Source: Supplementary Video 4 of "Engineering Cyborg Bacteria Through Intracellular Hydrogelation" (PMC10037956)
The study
The authors infuse E. coli with PEG-diacrylate monomer and a photoinitiator by one freeze-thaw cycle, crosslink the polymer inside the cells with UV-A light, and treat the culture with carbenicillin to remove cells that were not hydrogelated. They then test which cell activities remain in these "Cyborg Cells".

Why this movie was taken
It is part of the motility test, in which treated and untreated cells of two strains were filmed. This one is listed as Cyborg (hydrogelated) E. coli MG1655; if it is Video 2, the strain is BL21 (DE3). It is a single greyscale panel, apparently transmitted light, with no fluorescent marker shown. There are 100 frames, about 5 s in total (roughly 0.05 s per frame), with no printed clock. The white bar is unlabelled; the matching figure gives 5 µm. Untreated cells are not in this movie.

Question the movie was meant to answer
Do hydrogelated bacteria move, and if so, how do individual cells behave over a few seconds?

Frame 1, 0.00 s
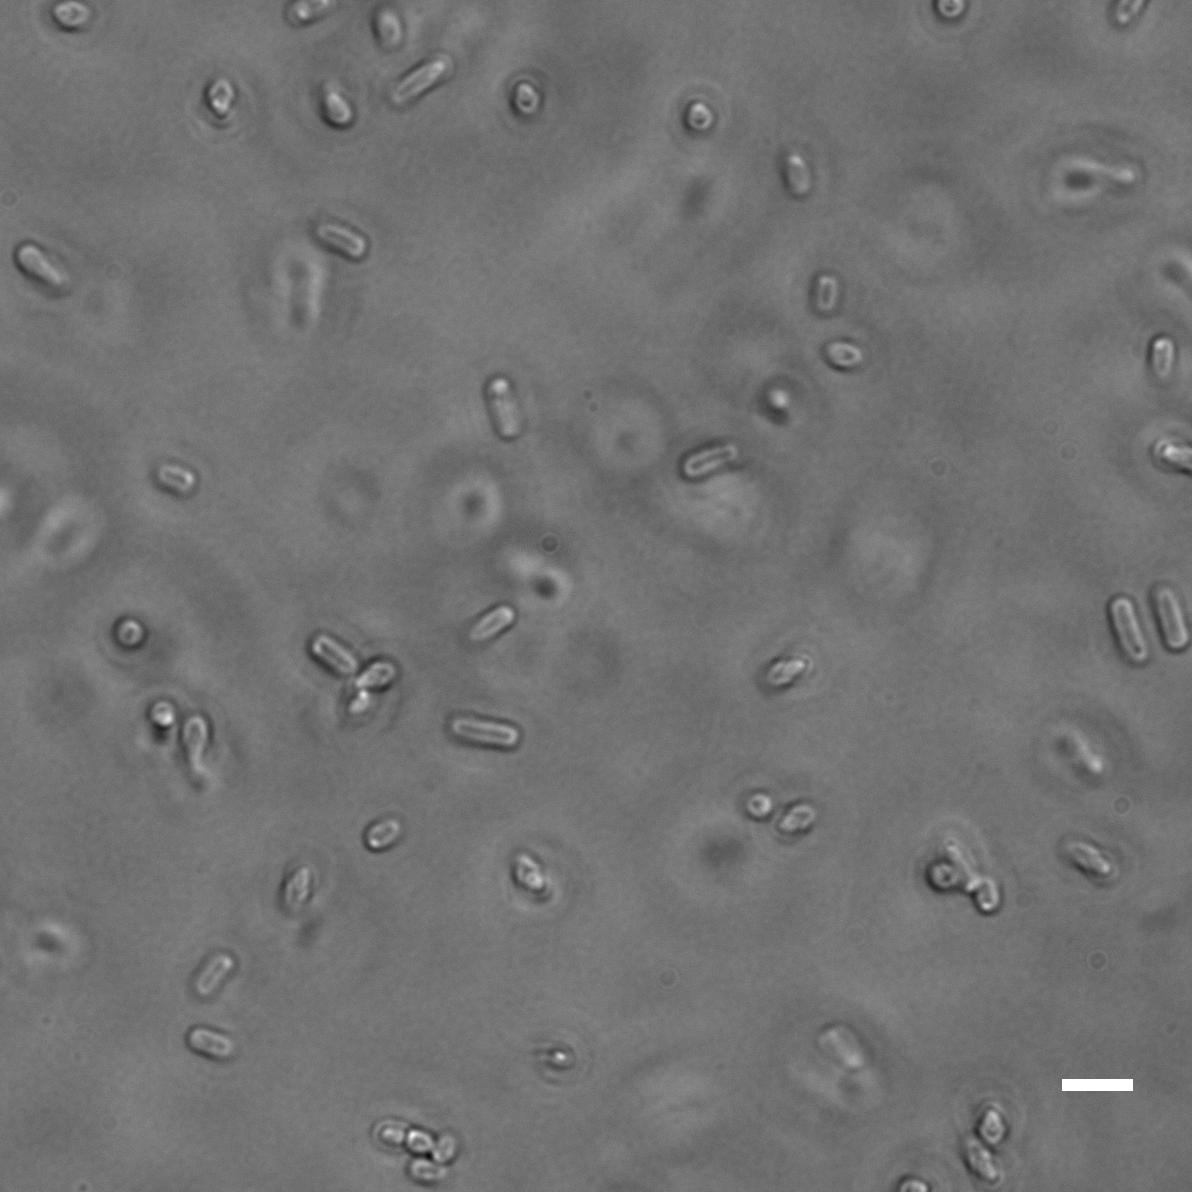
These are *E. coli* whose cytoplasm should now hold a crosslinked PEG-diacrylate network, so the question is whether a gelled interior still supports swimming. Normally, protons flowing inward through the MotA/MotB stators turn rotary motors in the envelope. The flagella bundle and drive runs of typically 10 to 30 µm/s, while phosphorylated CheY diffuses through the cytoplasm to the motors and triggers tumbles. Swimming therefore needs assembled flagella, an energised inner membrane and, for tumbling, a cytoplasm that lets CheY move. Freeze-thaw, gelation or carbenicillin could each impair one of these.

In this frame most cells keep a rod-shaped envelope with a sharp refractile outline, many about 2.5 to 5 µm long if the bar is 5 µm. The compact round profiles are probably rods seen end-on or tilted, though some could be rounded cells. Blurred cells lie at other depths, so at least part of the population seems suspended in fluid. A few cells touch in small clusters, and a few look club-shaped, possibly from tilt or envelope damage.

Flagella are not resolved, and one frame cannot show motility. Over 5 s, Brownian motion should jiggle a free cell by only a micron or two, whereas an active swimmer would cross tens of microns.

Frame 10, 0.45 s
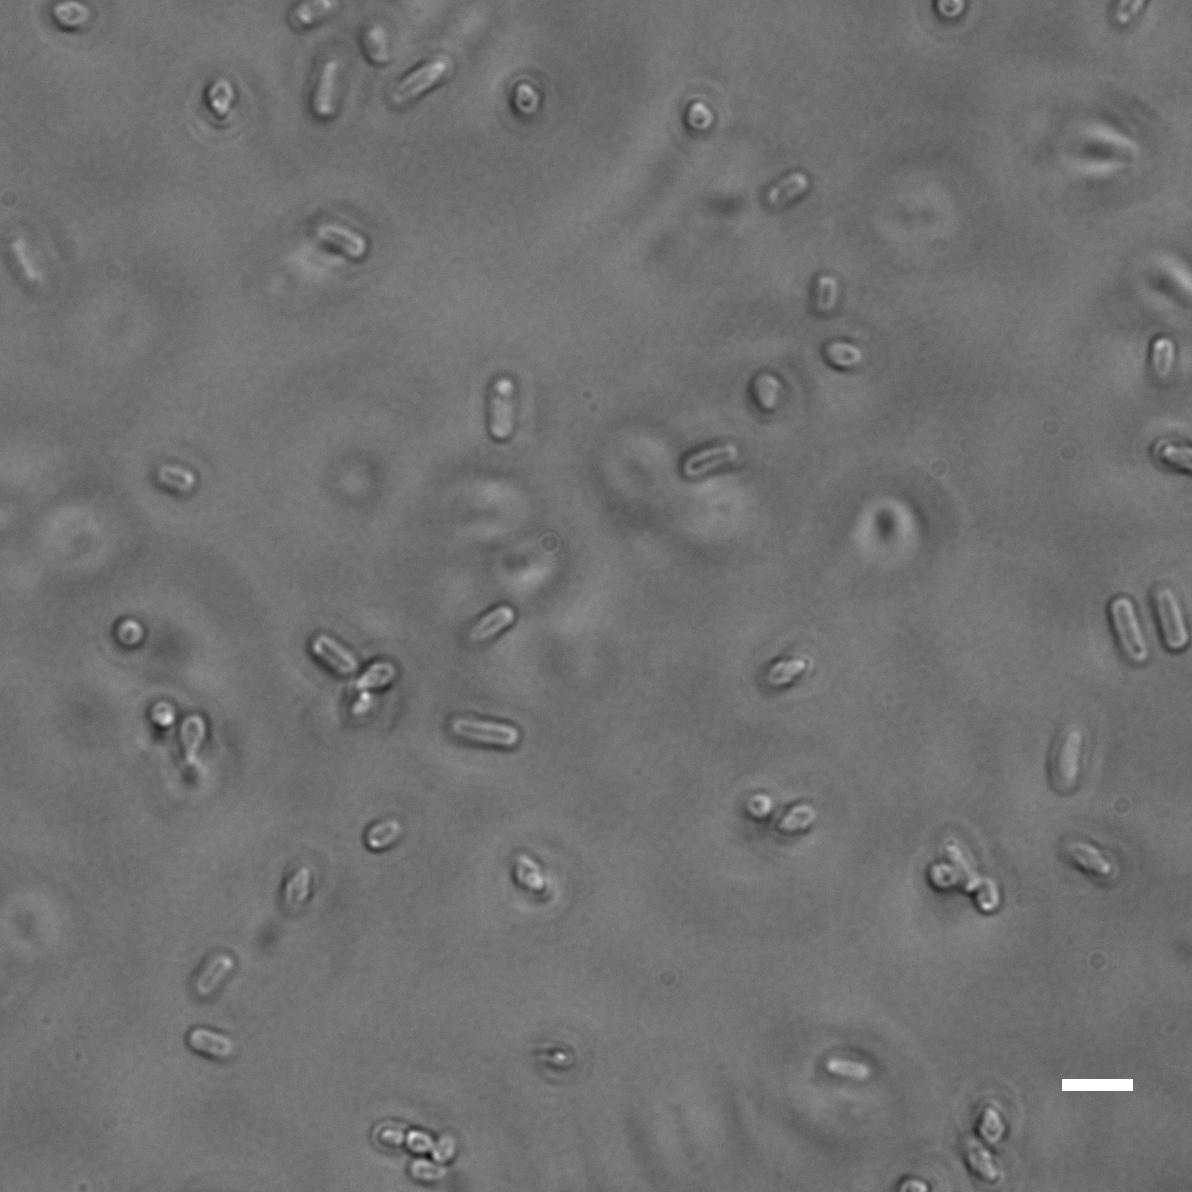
The gelled cells show reorientation and small displacements so far, but no clear swimming. Most sharply focused rods and clusters hold position and angle, so they are probably stuck to the glass, where immobility says little about their motors. Other cells are looser. A short rod in the upper right of centre swings from upright to roughly crosswise by about 0.2 s, foreshortening on the way, then points obliquely. A compact cell near the top lays out into a longer rod, confirming that tilt explains some short profiles, while others drift into or out of focus.

At 10 to 30 µm/s, a swimmer would have covered about 4.5 to 13 µm. The cells that can be followed shift by only about one to two microns, and the short rod's turning does not continue as steady rotation. Thermal buffeting is therefore the simplest explanation, though brief or weak flagellar torque on an attached cell remains possible. Cells deep out of focus cannot be judged.

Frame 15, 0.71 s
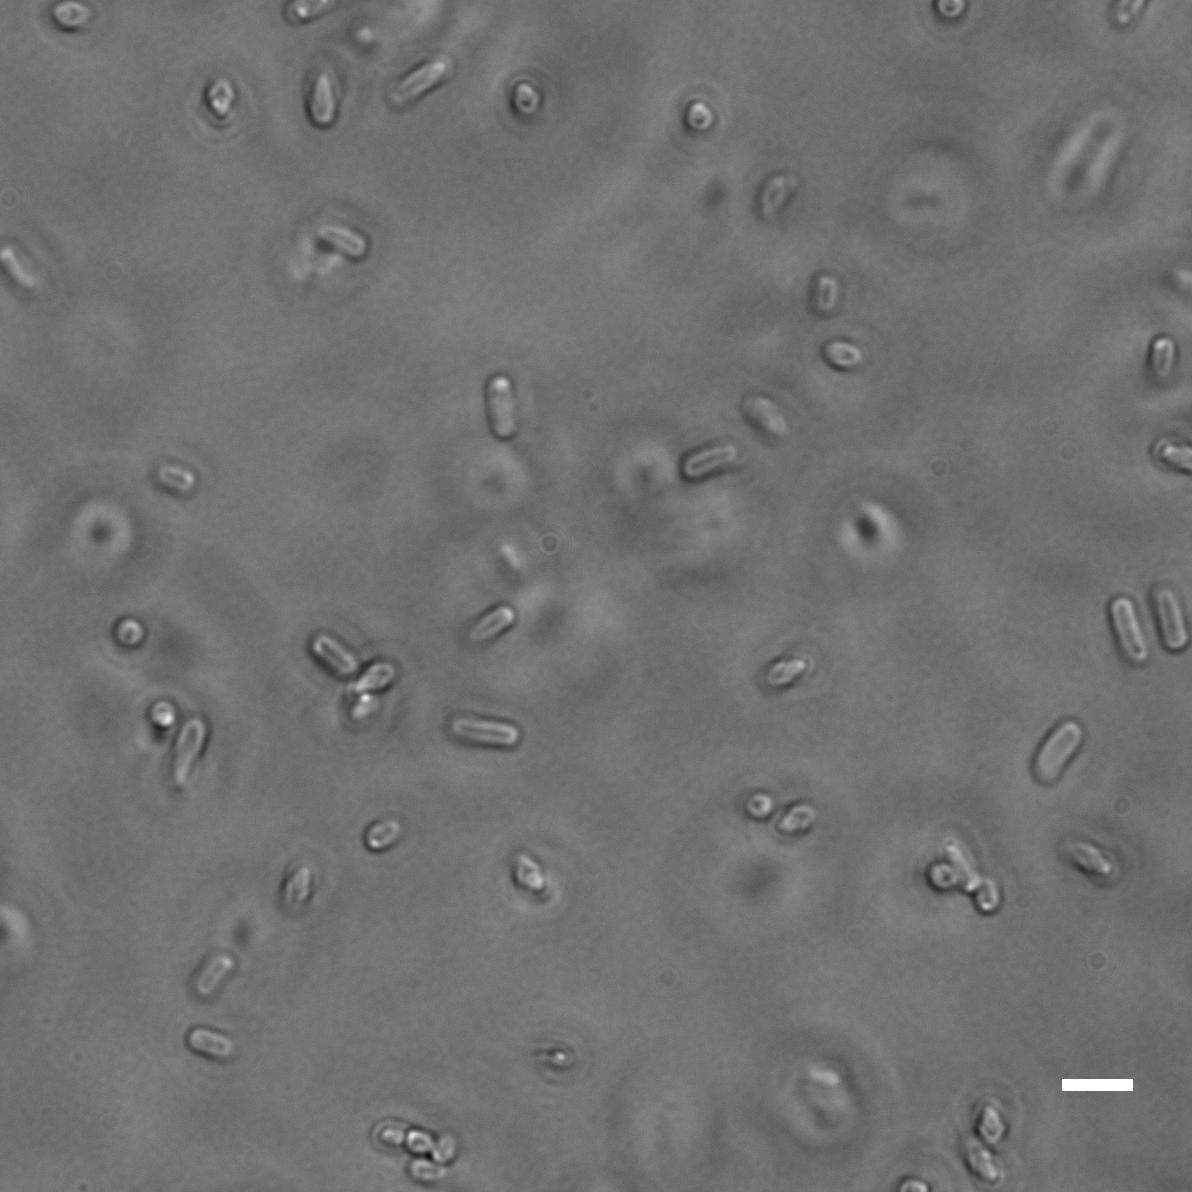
Loose gelled cells turn and tilt, but no traceable cell makes a sustained run. On the right, a rod about 5 µm long leans slightly one way by 0.56 s, then turns back through roughly 40° by 0.71 s while staying in nearly the same place. Nearby rods stay still, so bulk flow is unlikely to explain it. The previously club-shaped cell beside a round cell now shows a full rod outline, so its shape came from tilt, not envelope damage.

My earlier preference for purely thermal motion was too confident: Brownian rotation should turn a 5 µm rod in water by only about 5 to 10° in 0.15 s. If playback matches real time, flagellar torque, perhaps on a cell held at one point, becomes a serious possibility; sped-up playback could restore the thermal explanation. The sharply focused rods and clusters remain fixed, so the cells are mechanically heterogeneous, probably because some adhere to the glass.

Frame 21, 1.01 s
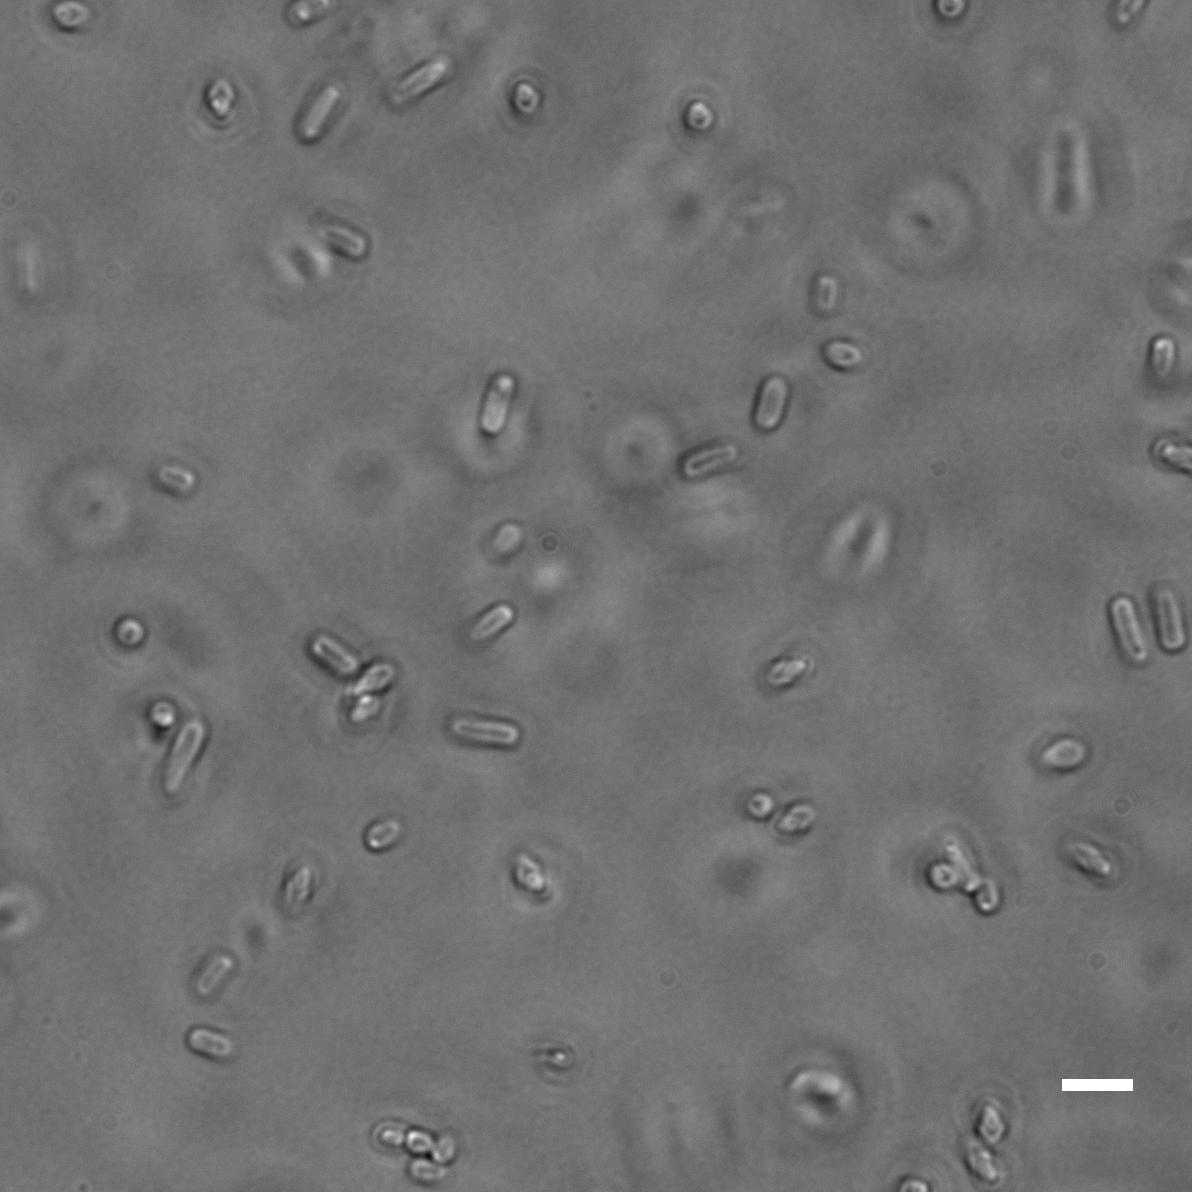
The loose gelled cells keep reorienting in place, independently and with reversals, and none that can be followed makes a directed run. The long rod on the right swings flatter by 0.81 s, back part-way by 0.86 s, then foreshortens as one end tips in depth. The out-of-focus rod at upper right swings one way and then returns. The short rod beside the small oval cell turns the other way by roughly 60°, over half of it in the first 0.05 s, but shifts only about 1 µm.

A tethered cell driven by a steadily turning motor should spin mostly in one direction, so these reversals weaken the flagellar-torque reading I raised earlier, although motor switching could also reverse it. Yet a jump that large exceeds the 5 to 10° that Brownian motion predicts for so short a rod in 0.05 s. Thermal tumbling in sped-up playback would probably explain both speed and randomness, but the true frame interval is unverified. The short rod further up drifts out of focus by 0.96 s, so it is free in depth, while stuck neighbours still hold position.

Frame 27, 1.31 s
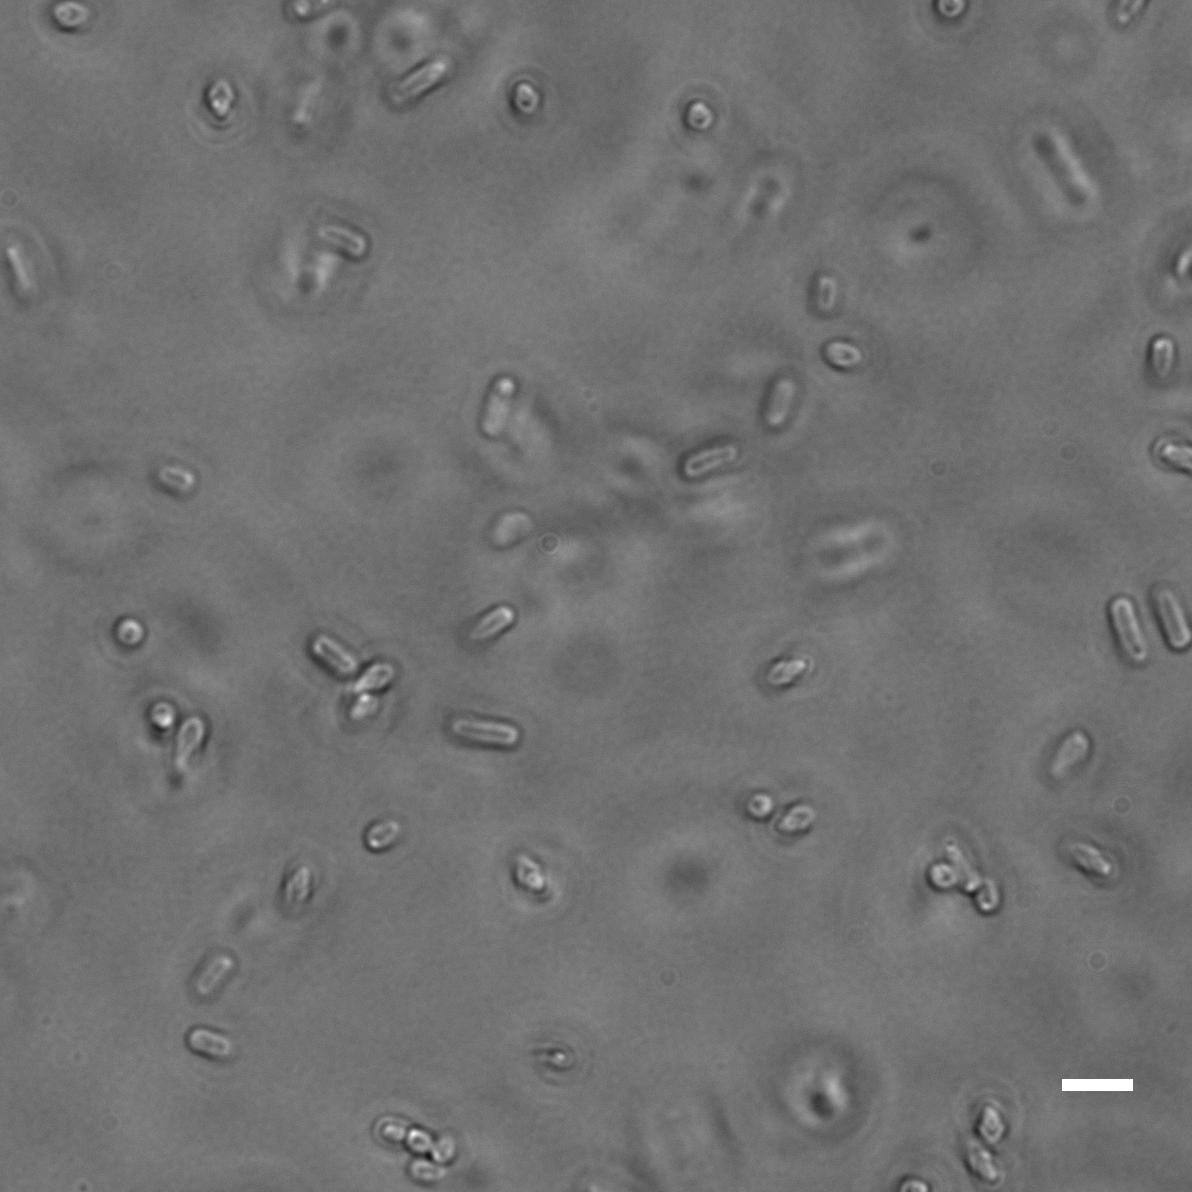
The loose gelled cells go on turning almost on the spot, each in its own pattern. The short rod beside the small oval cell swings about 50° toward crosswise by 1.16 s, then returns nearly upright by 1.31 s, staying within about 1 µm. A blurred rod to its lower right turns roughly 55° in one sense throughout, while the blurred rod at upper right leans the opposite way, so bulk flow cannot be turning them all. A rod near the top, sharp at first, swings upright and then leaves focus, and the rod beside the round cell at left foreshortens.

Turning this far with so little travel does not by itself need a motor. A free rod 2 to 3 µm long, given enough time to turn 50° by diffusion, would typically wander only about 1.5 to 2 µm, so staying within 1 µm is unremarkable. Sped-up thermal motion therefore remains the simpler reading; weak or uncoordinated flagellar torque, or thermal motion on a loose tether, remain possible. No followed cell makes a run, and the stuck cells stay put.

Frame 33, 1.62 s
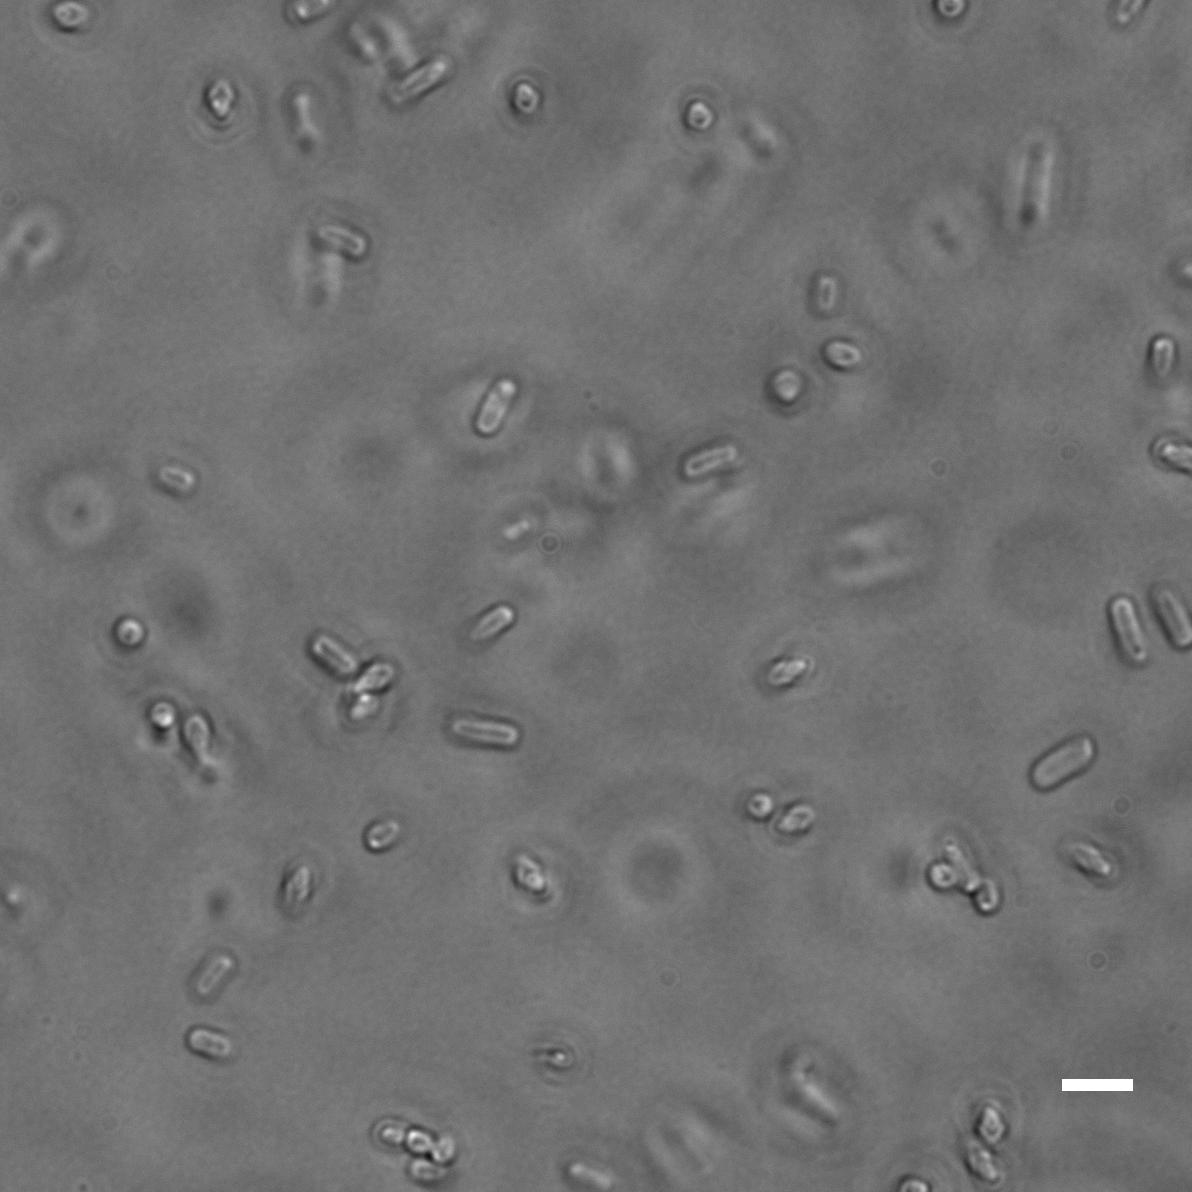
The loose gelled cells now turn through depth as well as in plane, still without a run. The short rod beside the small oval cell swings from near upright to roughly crosswise by 1.46 s, then foreshortens until it looks round at 1.62 s, standing nearly on end after shifting only about 1 µm. The long rod above the cluster at lower right does the opposite, laying out to its full length of nearly 5 µm.

The rod beside the round cell at left keeps its upper end in place while its lower end sweeps about 2 µm, suggesting attachment at that end. The blurred rod at upper right instead swings about 40° in one sense while drifting roughly 2 µm. Turning together with a micron or two of drift is what free thermal motion in sped-up playback would give. Loosely held and free cells probably coexist, and flagellar torque remains possible but unproven. The sharply focused stuck cells stay fixed, so stage movement is not the cause.

